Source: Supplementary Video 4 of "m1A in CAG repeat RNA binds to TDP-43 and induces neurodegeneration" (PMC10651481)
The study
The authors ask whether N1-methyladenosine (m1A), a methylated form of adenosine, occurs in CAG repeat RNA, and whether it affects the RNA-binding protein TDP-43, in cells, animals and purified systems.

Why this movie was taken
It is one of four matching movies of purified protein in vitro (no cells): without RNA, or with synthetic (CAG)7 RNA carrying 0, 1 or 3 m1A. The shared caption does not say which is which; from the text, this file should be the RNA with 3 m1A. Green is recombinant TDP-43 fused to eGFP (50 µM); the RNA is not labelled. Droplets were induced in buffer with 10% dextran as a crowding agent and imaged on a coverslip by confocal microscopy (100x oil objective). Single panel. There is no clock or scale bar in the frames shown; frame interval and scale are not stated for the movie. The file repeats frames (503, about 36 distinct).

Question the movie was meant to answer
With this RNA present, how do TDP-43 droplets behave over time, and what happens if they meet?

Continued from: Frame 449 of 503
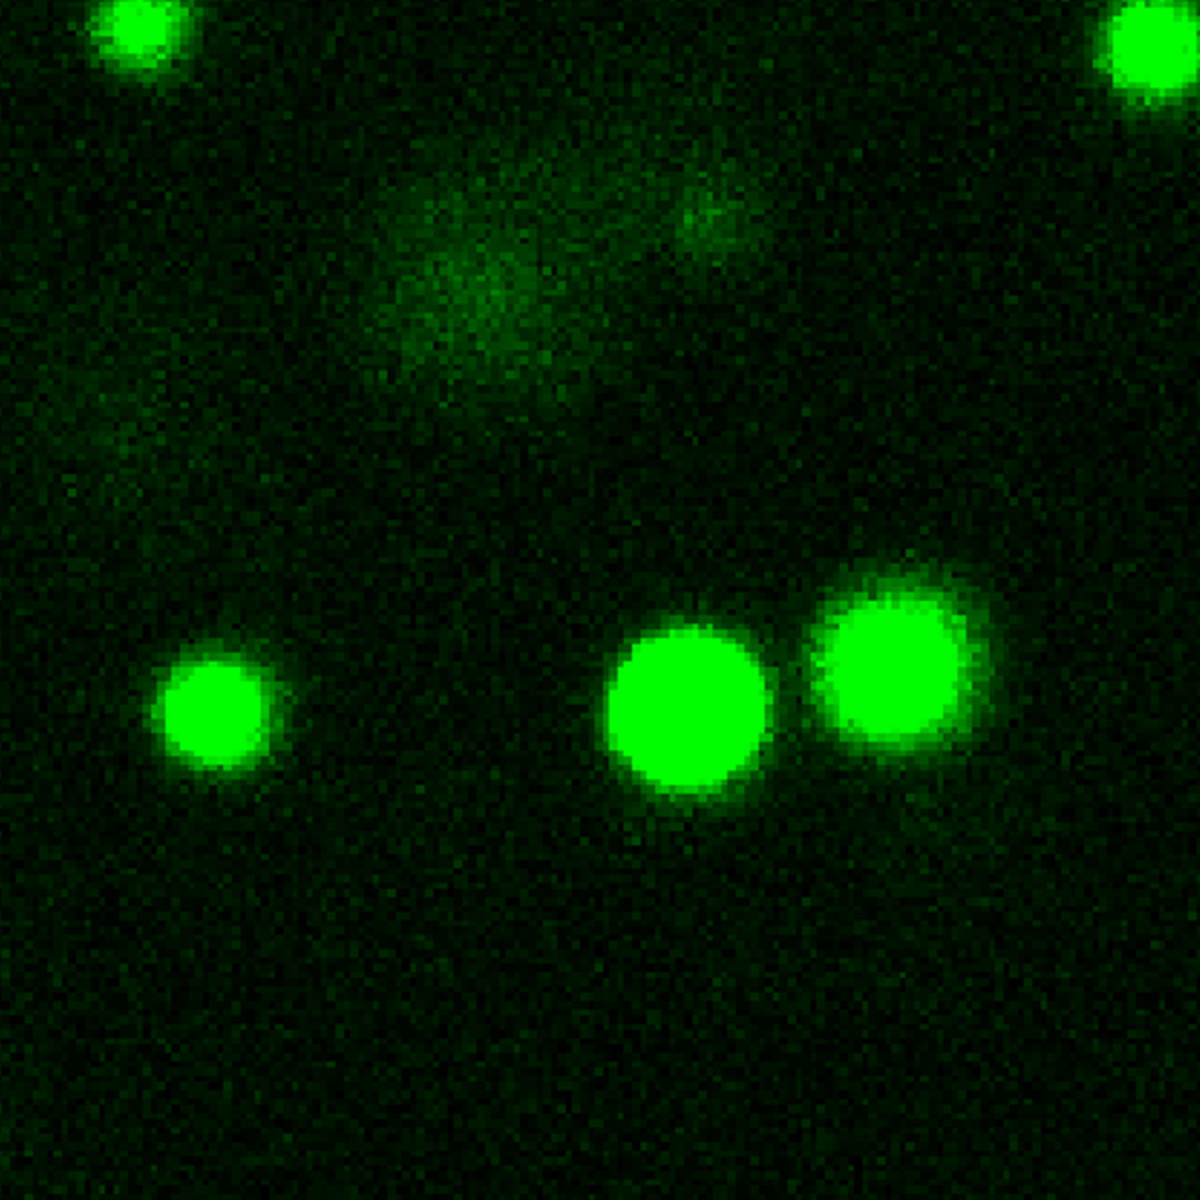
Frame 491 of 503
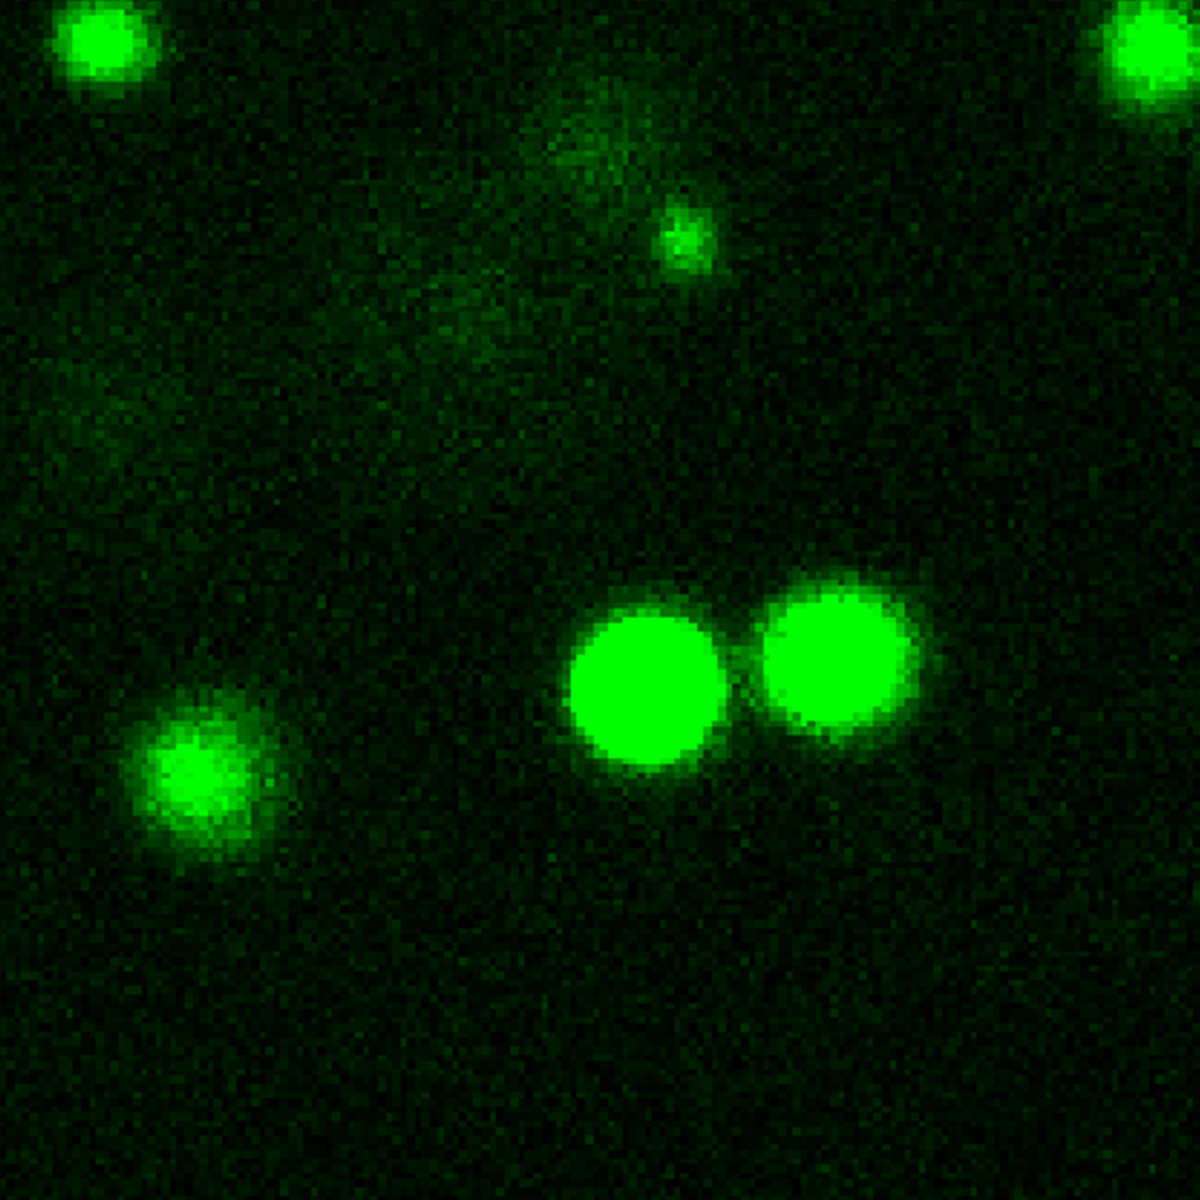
The central TDP-43-eGFP droplets drift back toward each other but remain two separate bodies. The gap between their rims narrows to about a fifth of a droplet diameter. Their re-approach fits the earlier reading of unequal Brownian steps within a shared drift. The right droplet's halo tightens, so it is probably coming nearer the focal plane; whether it also nears its partner's depth is unclear. The faint light between them is best read as overlapping blur, since both rims stay round, with no neck or bulge.

The left-edge droplet moves roughly at right angles to the pair and spreads as it defocuses. The small droplet near the upper edge returns from a blur to a compact spot, probably refocusing rather than condensing anew.

With the movie almost over, no coalescence has been seen, but no contact has been proved either. The lack of fusion is compatible with gel-like droplets without demonstrating them. Distinguishing these would need a clear, sustained collision in one plane, or a separate test such as photobleaching recovery.

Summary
TDP-43-eGFP separates into a dense phase, droplets, and a dilute one; from other work, weak contacts between its disordered tails drive this and crowding promotes it [PMC12930980]. The partner is probably (CAG)7 with three m1A, but the RNA is unlabelled.

At frame 1 the droplets had already formed, and throughout they drifted with largely shared flow plus Brownian motion. The central pair's centres came from about 2.4 droplet diameters apart at frame 1 to 1.5 at frame 225 and just under one at frame 323, where they overlapped slightly in projection while the right droplet defocused. They remained paired near frame 393, then reopened by frame 449. At frame 491 they were again two round droplets of about their original size, a fifth of a diameter apart. Other droplets moved in and out of focus, which explains most brightness changes. I saw no clear condensation, dissolution or growth. File frames are the only clock.

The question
The droplets stayed round and mobile, and the one pair that came together did not coalesce. Frames 281 to 393 show them at touching range, and frames 449 and 491 show two whole droplets afterwards. Each of the three matching movies, whose RNA conditions are not labelled individually, shows a pair joining and rounding into one droplet within about 4 to 12 successive images. This pair spent about nine images at touching range without doing so. That fits reduced fluidity but does not establish it: the right droplet's defocus means they may never have touched, and in one matching movie a pair also overlapped and separated before fusing later. A gel-like interior or an undrained film of dilute phase could each have prevented merging; their separation shows no lasting adhesion. A commentary on the study reports that (CAG)7 with three m1A makes TDP-43 more prone to gel-like assembly than the same RNA with none or one [PMC11745451]. One pair here cannot prove that; many in-plane encounters per RNA would be needed.

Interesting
1. The central droplets approach in about 15 of 20 image-to-image steps up to frame 281, then stay within about a third of a diameter, rim to rim, until frame 491. Molecular attractions cannot reach across the early gap, so I favour uneven flow bringing them together, then slowed separation of close spheres in viscous dextran, or chance. Tracking many pairs in 3D, with dextran varied, would test it.

2. The upper-right droplet moves less than half as far per step as the other large droplets, though mostly in the same direction, suggesting slower fluid near the coverslip or loose attachment. I am confident its motion differs, but not why. Z-stacks and differently coated glass would distinguish these.

3. The upper-right droplet's outline narrows by roughly a fifth between frames 1 and 323 and by more than a quarter by frame 491, when its rim also softens. It may be losing protein to the dilute phase, but a slow change of depth is likelier: the left central droplet widens and then returns to its first size, and the left-edge droplet keeps its size whenever it is sharp, which argues against general loss or bleaching. Confidence is low. Unsaturated z-stacks measuring volume, with reduced-illumination controls, would settle it.

